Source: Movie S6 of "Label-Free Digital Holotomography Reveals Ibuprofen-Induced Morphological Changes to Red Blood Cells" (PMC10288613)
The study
The authors use label-free digital holotomographic microscopy, which maps refractive index in 3D with a low-power 520 nm laser, to film living human red blood cells from a healthy donor while ibuprofen solutions of different concentrations (0.25 to 3 mM) are added.

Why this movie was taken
It follows one cell closely, to complement wide-field movies of many cells. Finger-prick blood was diluted 1:1000 in PBS and left to settle in a dish at 25 °C; ibuprofen in PBS was added about 40 s after recording began. The concentration is most likely 1.5 mM, as in the supplementary list; the main text numbers the movies differently and gives 0.25 mM for S6. There is no dye: the single panel shows a red computer-drawn surface fitted to the thresholded refractive-index data, so the red colour is not a marker. Tomograms were acquired every 2 s for 20 min. The printed clock (min:s) runs from 00:00 to 20:00. Scale bar 1 µm.

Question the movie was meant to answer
Does the shape or surface of a single red blood cell change over time after ibuprofen is added, and if so, how?

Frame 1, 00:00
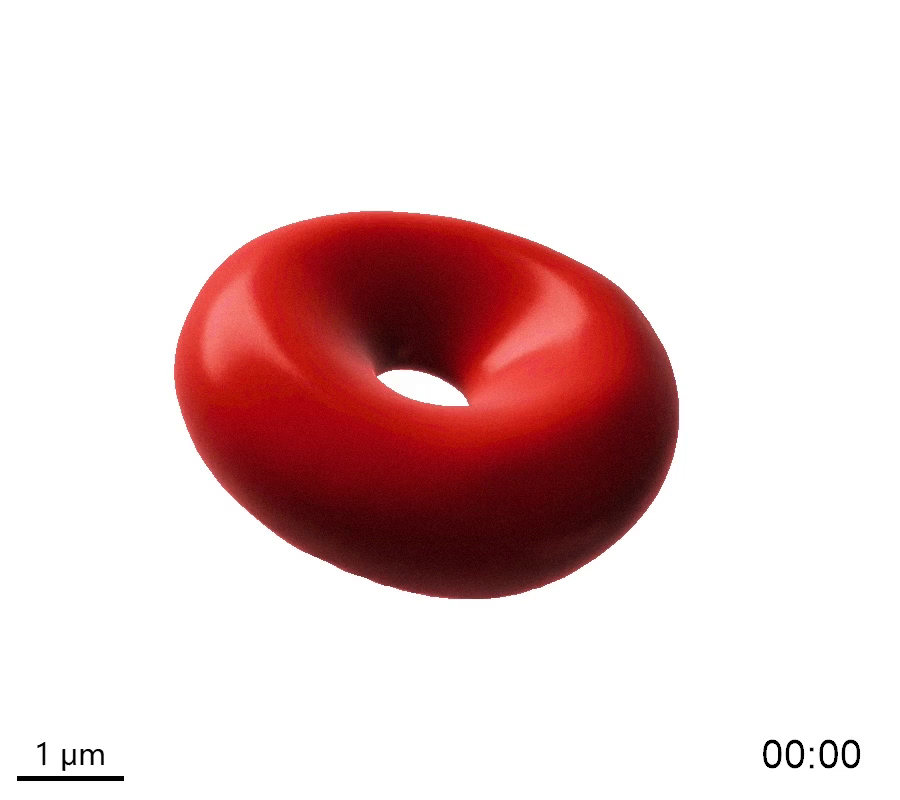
This human red blood cell is at rest as a discocyte, before any drug has been added: it has a smooth, thick rim around a deep central dimple. A mature red cell has no nucleus or organelles. It is essentially a concentrated haemoglobin solution, the main source of refractive-index contrast here, inside a lipid bilayer anchored to a spectrin-actin network through ankyrin-band 3 and protein 4.1 complexes. Its membrane area exceeds what a sphere of the same volume would need, so the cell can fold through capillaries and spring back. The biconcave form balances bilayer bending, skeletal elasticity and cell volume, which ion pumps and channels maintain.

The opening through the centre is almost certainly not a real hole; the cell is thinnest there, and its signal probably falls below the surface threshold. By the printed bar the cell is nearly 5 µm long, but cells in the study's wide-field recordings span about 7 to 9 µm, so lengths read from this bar are best used as ratios.

The experiment asks whether ibuprofen, due at about 40 s, upsets this balance. In other work, anionic amphiphiles enter mainly the outer leaflet, and expanding it relative to the inner one favours outward spicules (echinocytes); inner-leaflet expansion favours cupping (stomatocytes). High salt, high pH and nearby glass can also produce echinocytes (PMC6474605). At present the rim has no spicules, and its slightly oval, uneven outline is the baseline against which any response must be judged.

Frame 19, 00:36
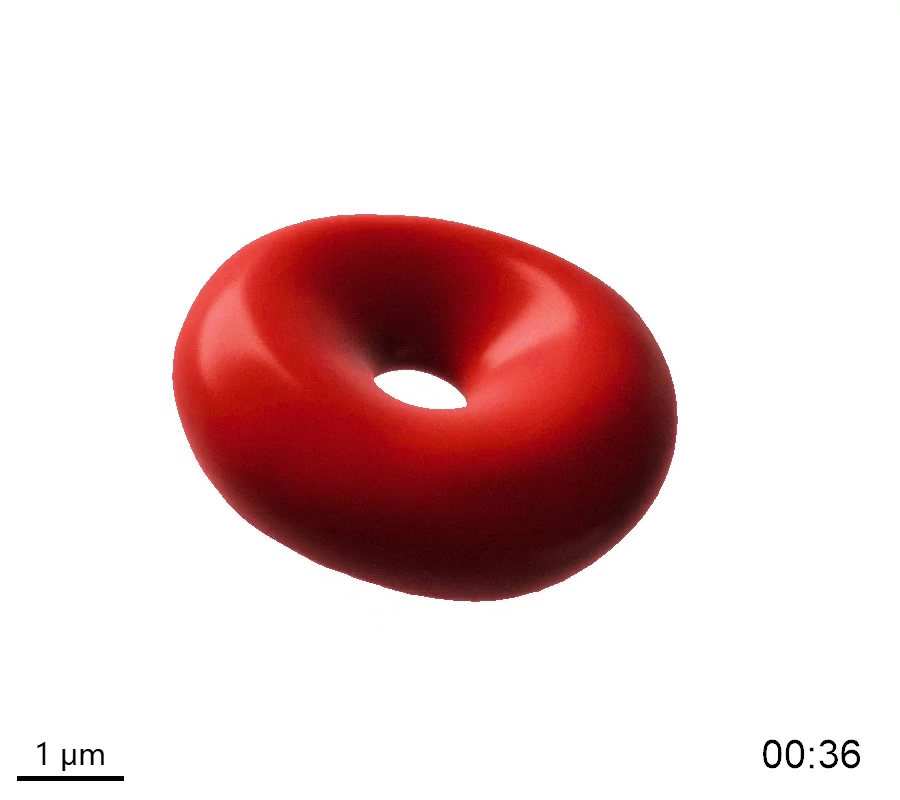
The cell holds its discocyte shape through the last seconds before ibuprofen is due, so its resting balance of bilayer bending, skeletal elasticity and volume is stable on this timescale. The rim stays smooth and thick and the oval outline persists, with no spicule or one-sided cupping. The gap at the thin centre widens by about a fifth within the first 16 s and then holds, which a very small change in thickness, tilt or signal near the threshold could produce. The outline otherwise varies by only about 1%. Some of this may be membrane flicker, which in other work comes from thermal motion plus a debated ATP-dependent contribution from the skeleton, but real flicker is mostly tens of nanometres and faster than one tomogram every 2 s, so noise in the fitted surface could explain it equally well.

This steadiness also suggests that half a minute of settling in PBS under the low-power laser does not by itself deform the cell. It does not rule out slower effects of dish contact or albumin-free buffer, which can produce echinocytes over longer times.

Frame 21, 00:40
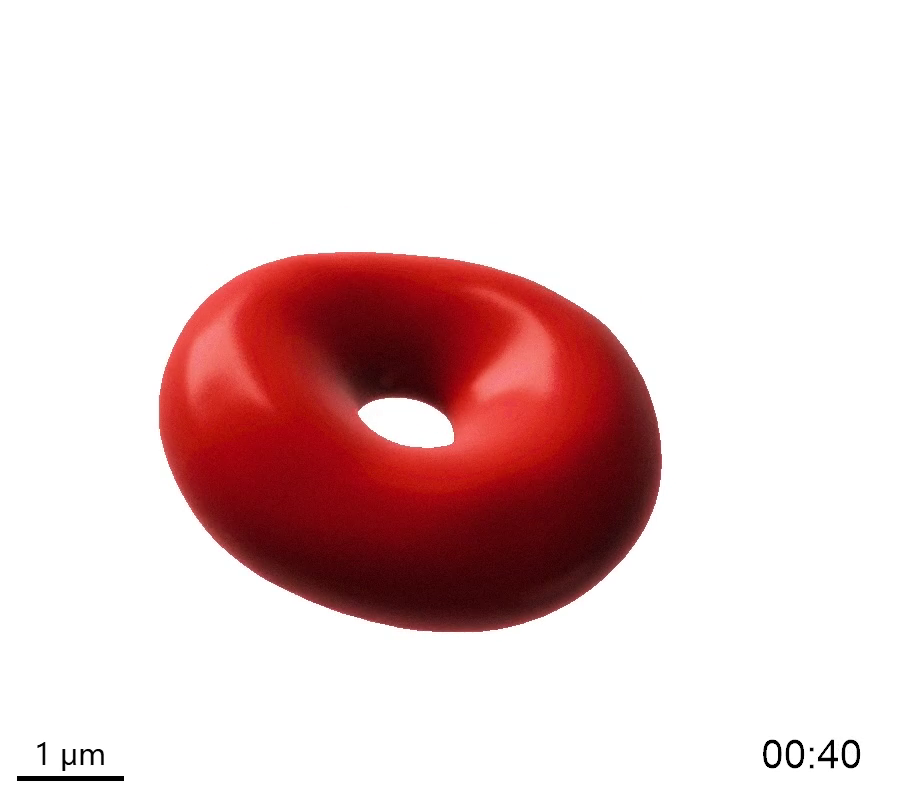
The cell is moved as a whole but keeps its discocyte shape, just when ibuprofen is due. In four seconds it shifts by about 7% of its own length, far more than its earlier movement, while its overall length and breadth barely change. The likeliest cause is the addition itself, jolting the dish or changing the focus or light path: in the study's wide-field recordings, all cells shift together by about 0.2 µm at this step, which separate cells dragged by flow would be unlikely to do. A membrane response to the drug should change curvature, but the rim is still smooth, with no spicules.

The gap at the thin centre becomes about 40% larger in area. A small tilt or optical change would do this, as would a slight thinning of the dimple that takes more of it below the threshold; one frame cannot separate them. Ibuprofen can probably enter a bilayer within seconds once it arrives, but nothing here yet shows that it has reached this cell or altered its membrane.

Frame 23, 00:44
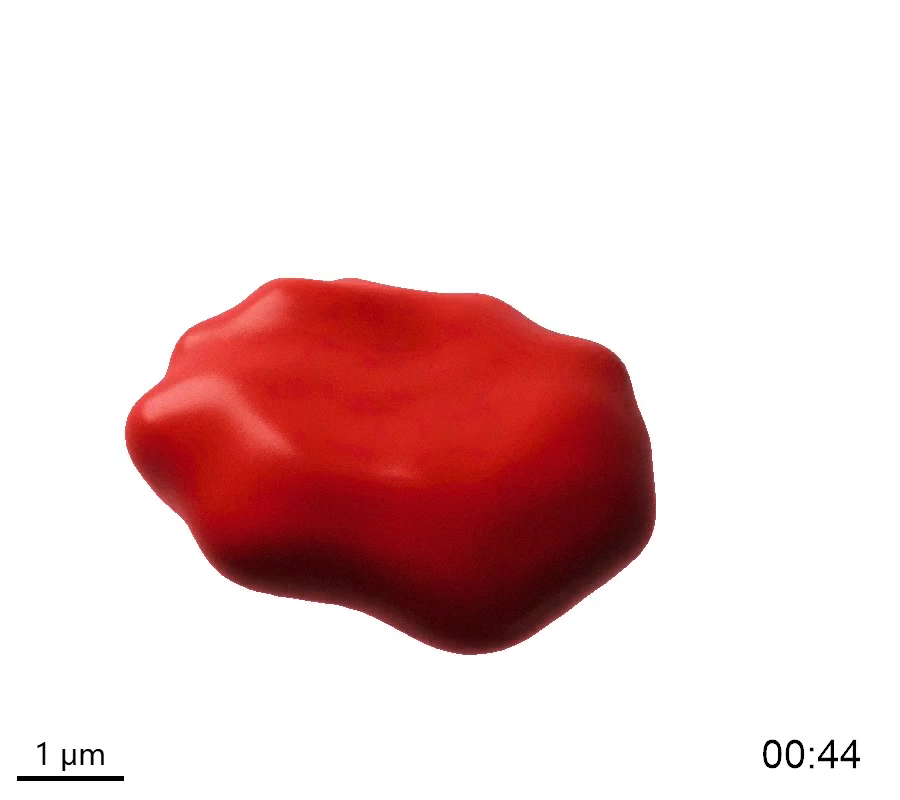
The cell abruptly loses its discocyte shape and crenates, becoming an early echinocyte within 4 s of the expected ibuprofen addition. Its smooth rim breaks into several blunt, outward bumps around the margin, the form called echinocyte I (PMC6474605), and the deep dimple flattens into a shallow, uneven face. The central gap closes, as expected if it was a thin region below threshold: haemoglobin-rich cytoplasm has probably moved inward from the rim. The cell does not shrink yet; it spreads about 5% in length while its breadth falls slightly. Cells in the study's wide-field recordings also broaden briefly at this step, by about 10% in area, so a short flat phase seems to be a normal part of the response. Volume cannot be read from this view.

The outward direction fits ibuprofen, mostly anionic at this pH, entering the outer leaflet and expanding it relative to the inner one. The spectrin skeleton resists this bending, which probably keeps the bumps broad. Such speed favours direct membrane insertion over ATP depletion or slow settling effects. A brief osmotic or pH disturbance, or flow during addition, remains possible; whether the bumps persist will help separate these.

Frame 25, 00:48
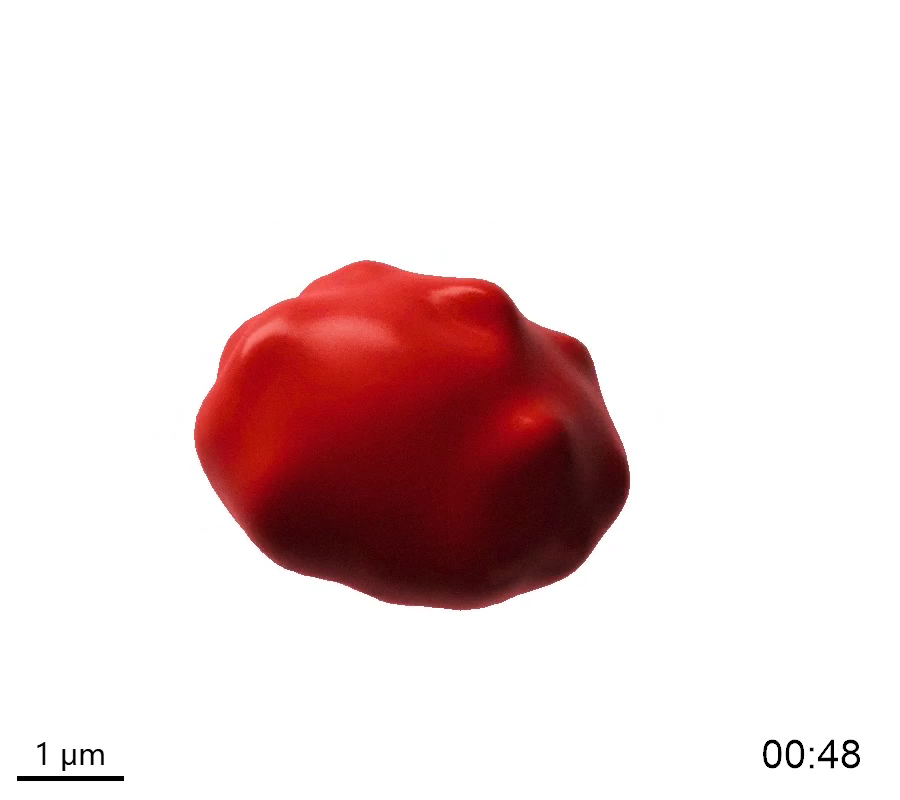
The cell moves further along the echinocyte path within 4 s, changing from a crenated disc to a rounder, knobbly body. Bumps now rise from its face as well as its margin, and the last of the dimple is replaced by a convex surface. The outline shortens from about 5 to 4 µm while its breadth falls only slightly, so the cell is probably thickening along the viewing direction as haemoglobin-rich cytoplasm redistributes. Tilting could account for some of the shortening, but not for the new bumps. Some water loss also remains possible.

Spread of the bumps over the face fits ibuprofen loading the outer leaflet across the whole membrane rather than at one site. A rounder body needs less envelope area, and the bumps can hold the excess. Some have become narrower and better defined, which suggests that outward bending is increasingly overcoming the spectrin network's resistance to shear and stretch. Continued progression makes a single jolt of flow a weaker explanation, though an osmotic or pH change is still not excluded.

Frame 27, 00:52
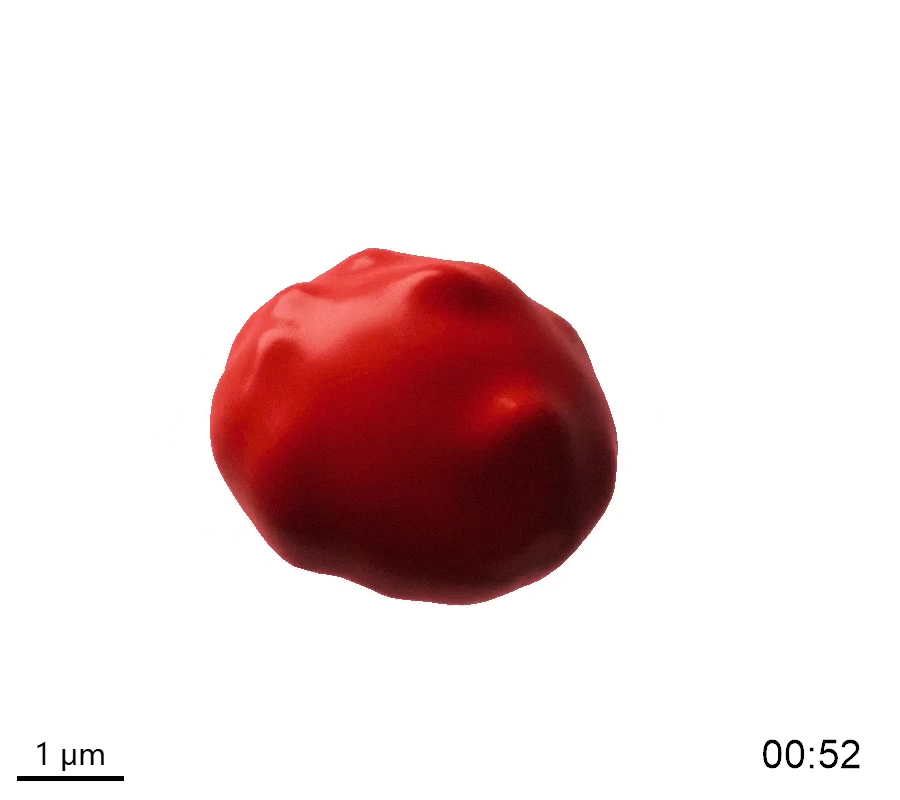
The cell keeps rounding, passing from a knobbly, elongated body toward a spheroidal echinocyte, but more slowly than in the previous 4 s. Its length falls from about 4.1 to 3.8 µm while its breadth stays near 3.3 µm. The bump on its face persists, so this outward bending is not a momentary flow dent. Bumps along one side of the margin flatten, while smaller, closer-set ones appear on the opposite shoulder. Several features shift together by about 0.2 µm, so a slight roll may account for part of this rearrangement.

In other work, stronger echinocytic agents make the body rounder and its spicules smaller and more numerous, as the outer leaflet's excess area grows. Ibuprofen is probably still accumulating there, with the spectrin network limiting how sharply the membrane bends. The slowing may mean that insertion is approaching equilibrium, or that the cell is running out of excess area. Water loss could contribute, and small spicules may fall below the surface's resolution; no membrane shedding is visible.

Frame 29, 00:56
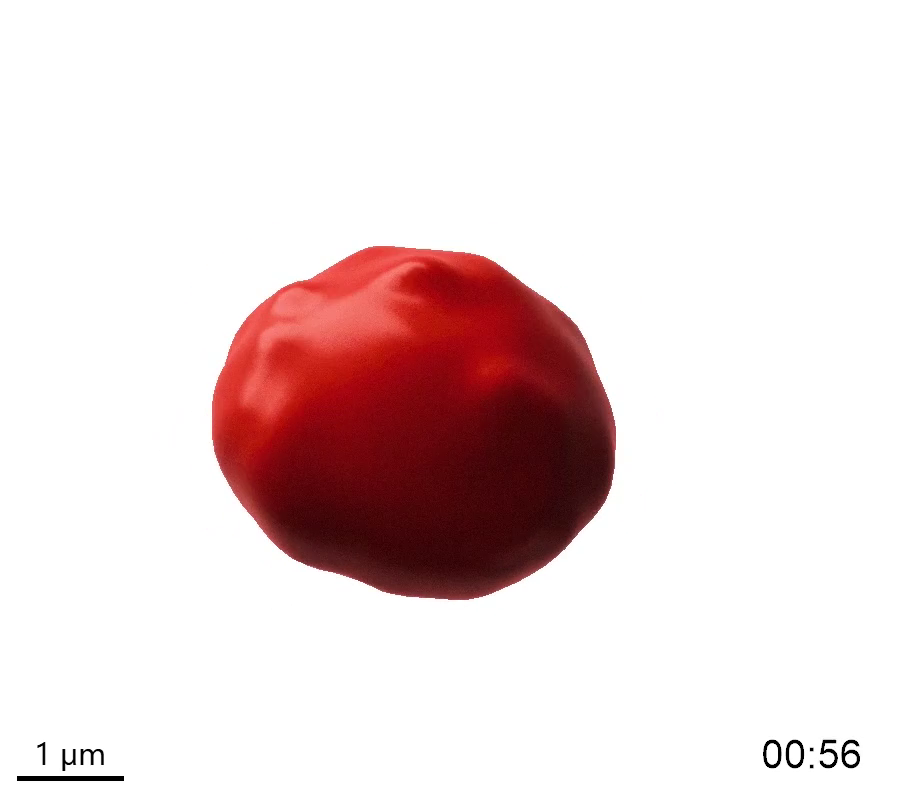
The cell has almost stopped rounding and holds as a spheroidal echinocyte, with its length and breadth staying near 3.8 and 3.3 µm after the large changes of the preceding seconds. The likeliest reading is a temporary balance: the outer-leaflet expansion driving outward bending is now nearly matched by the elasticity of the spectrin network and by the limited spare membrane area. Whether ibuprofen uptake has itself levelled off cannot be read from shape.

The membrane still rearranges within this steady outline. The bump on the face becomes lower and broader and shifts about 0.3 µm toward the bumpy shoulder, where one bump becomes narrower and more distinct. Excess area may be passing between neighbouring bumps, but a small roll of the cell could explain much of the shift and some of the apparent softening. Crenation lasting more than 10 s makes a brief flow disturbance less likely; a sustained osmotic or pH effect remains possible.

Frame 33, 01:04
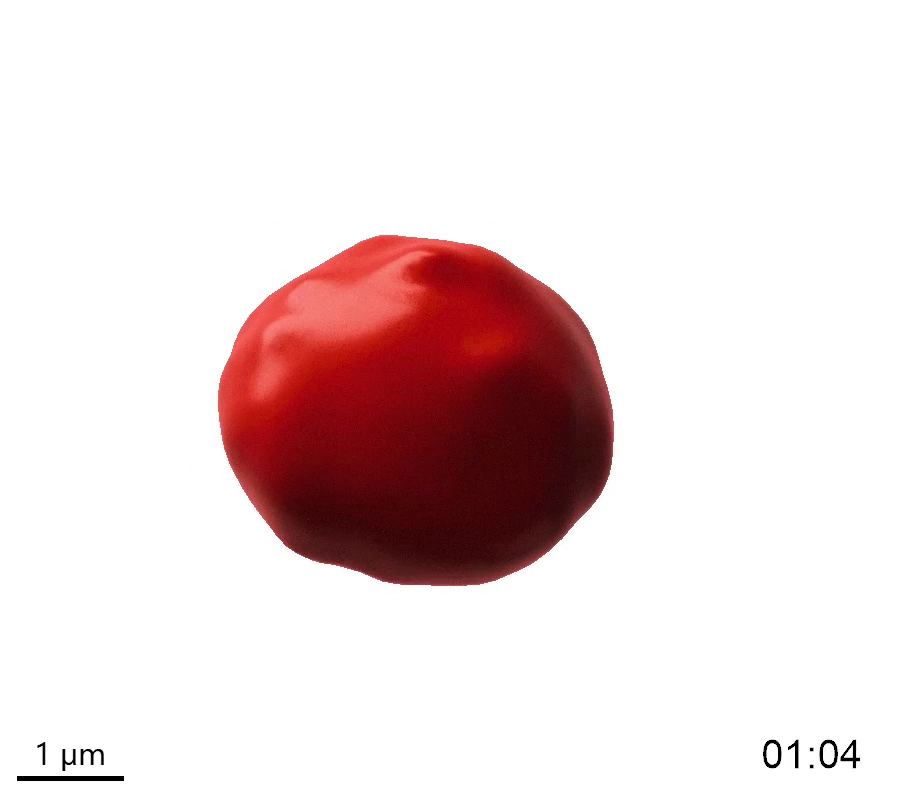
The cell stays a spheroidal echinocyte, but its surface smooths slowly, a small step toward the sphero-echinocyte end of the series. Over 8 s the bump on its face becomes a low swelling and the bumps on the shoulder soften and partly merge, while the outline shrinks only about 2%, too little to call a volume change. The face bump shifts about 0.25 µm, roughly twice as far as the cell outline, so a slight roll probably contributes, turning some bumps out of view.

If the smoothing is real, the membrane that formed these bumps must go somewhere without visible enlargement. Continued outer-leaflet expansion could be repacking it into spicules too fine for this surface to resolve, or the cell could be losing it as vesicles, though none are seen. Relaxation toward the discocyte is less likely, because no dimple returns. A few broad bumps and a marginal hollow remain, so the spectrin network probably still limits how far the cell can round.

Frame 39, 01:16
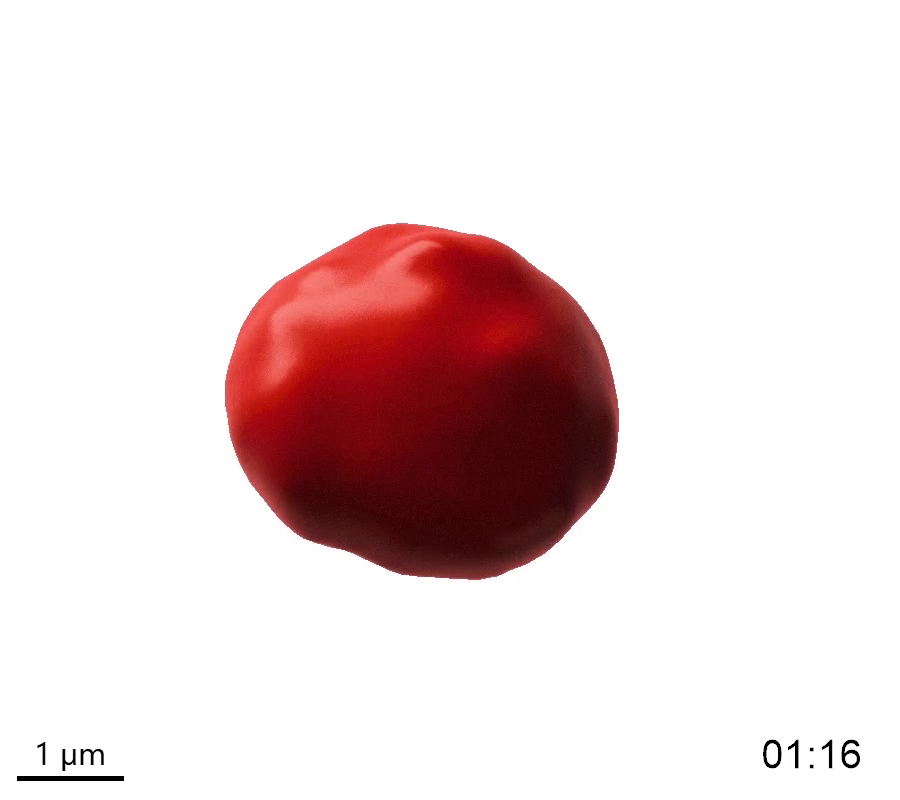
The cell reaches its roundest, smoothest form and holds as a spheroidal echinocyte, with little net change over 12 s. Its length stays near 3.7 µm and its breadth near 3.3 µm, and the ridged shoulder, the low swelling on its face and the marginal hollow all persist. One small notch beside the shoulder fills in, but smoothing does not spread further, so the cell stops short of a fully smooth sphere.

The cell as a whole has drifted back to about where it lay before 00:40, so the shift at the addition was temporary. The face swelling drifts about 0.15 µm relative to the outline, most simply explained by a slight roll as the cell settles.

This plateau fits a near balance between outward bending, driven by outer-leaflet expansion, and the resistance of the spectrin network. Ibuprofen exchange between buffer and membrane may be close to equilibrium, though shape alone cannot show this. Crenation lasting more than 30 s rules out a passing dent from flow, because a red cell springs back from that quickly. It does not rule out a short exposure to unmixed, stronger drug near the cell, and a lasting osmotic or pH change also remains possible.

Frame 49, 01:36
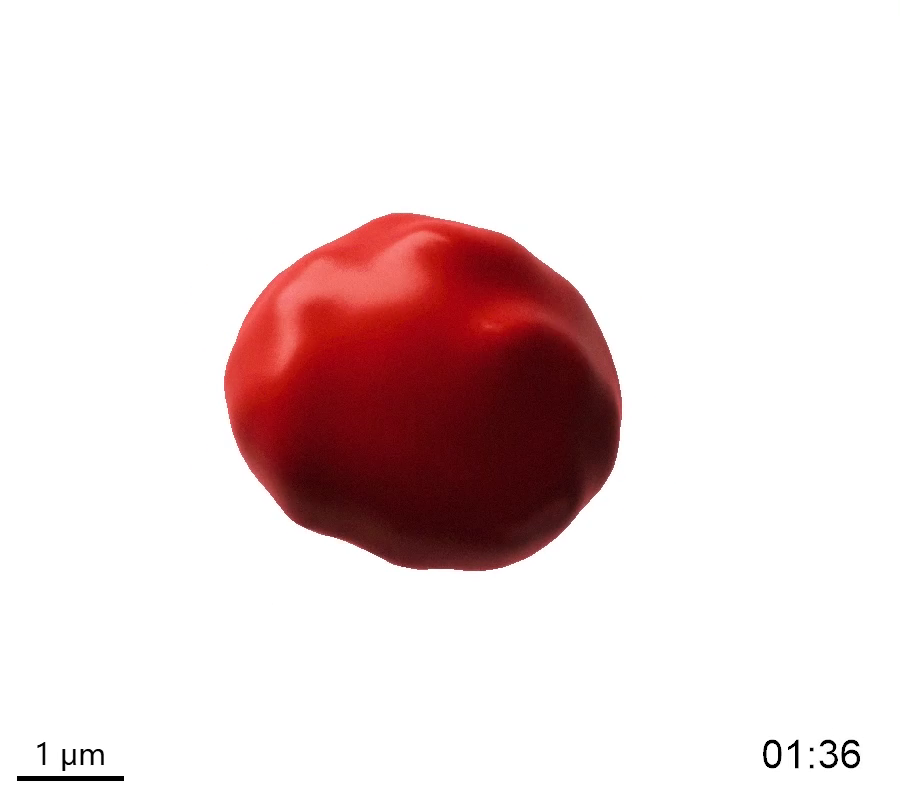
The cell remains a spheroidal echinocyte, but its membrane is still remodelling within a nearly constant outline. Length and breadth stay near 3.7 and 3.3 µm, while the low swelling on the face sharpens into a curved ridge reaching toward the margin, with a deeper trough between it and the bumpy shoulder. The ridge was faint for most of these 20 s and became distinct mainly in the last 4 s. On the shoulder, a shallow pit deepens and then opens into a notch between bumps.

Relief therefore returns where it had faded, so the earlier smoothing was not a steady loss of bumps. Probably the excess outer-leaflet area is being redistributed laterally, as bumps compete for membrane while the spectrin network resists their sharpening. Slow further ibuprofen uptake could also drive this. The whole cell shifts by less than 0.1 µm, and a small roll might expose the ridge more, but would not easily explain the trough and notch together. The ridge's persistence needs checking.

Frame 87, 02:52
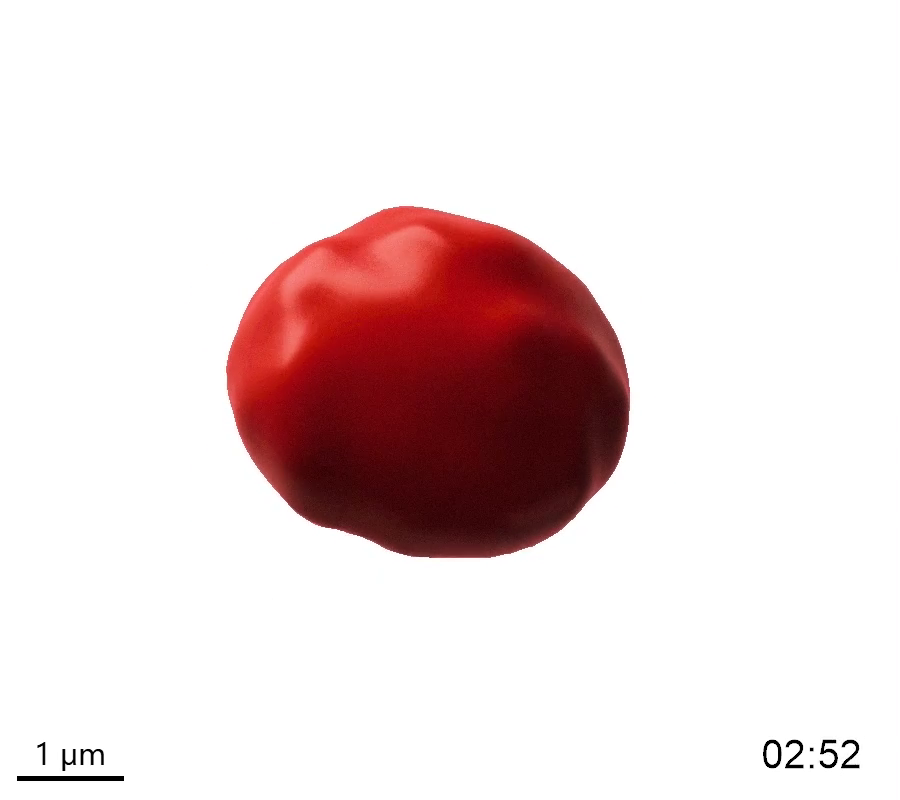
The cell remains a spheroidal echinocyte two minutes after crenation began, with only slow, local remodelling of its membrane. Length and breadth stay within about 0.1 µm of 3.7 and 3.3 µm. The ridge on the face loses its sharp crest within the first 12 s, then persists as a lower fold of varying relief, so its earlier sharpening was at least partly a passing fluctuation. On the margin beyond the trough, a small bump flattens by about 02:16, while the shoulder keeps two distinct bumps and the dip between them comes to notch the margin.

The bumps keep roughly the same places, which suggests that the spectrin network and its membrane anchors help hold the pattern while excess membrane shifts slightly between neighbours; slight rolling could mimic some of this. The absent dimple fits sustained outer-leaflet expansion, but two minutes is too short to call the change lasting: in another single-cell recording from this study, probably at the lowest dose, the crenated cell kept its bumps for several minutes before a disc form returned. The straight lower edge may be a reconstruction limit, so it is not evidence of flattening or adhesion.

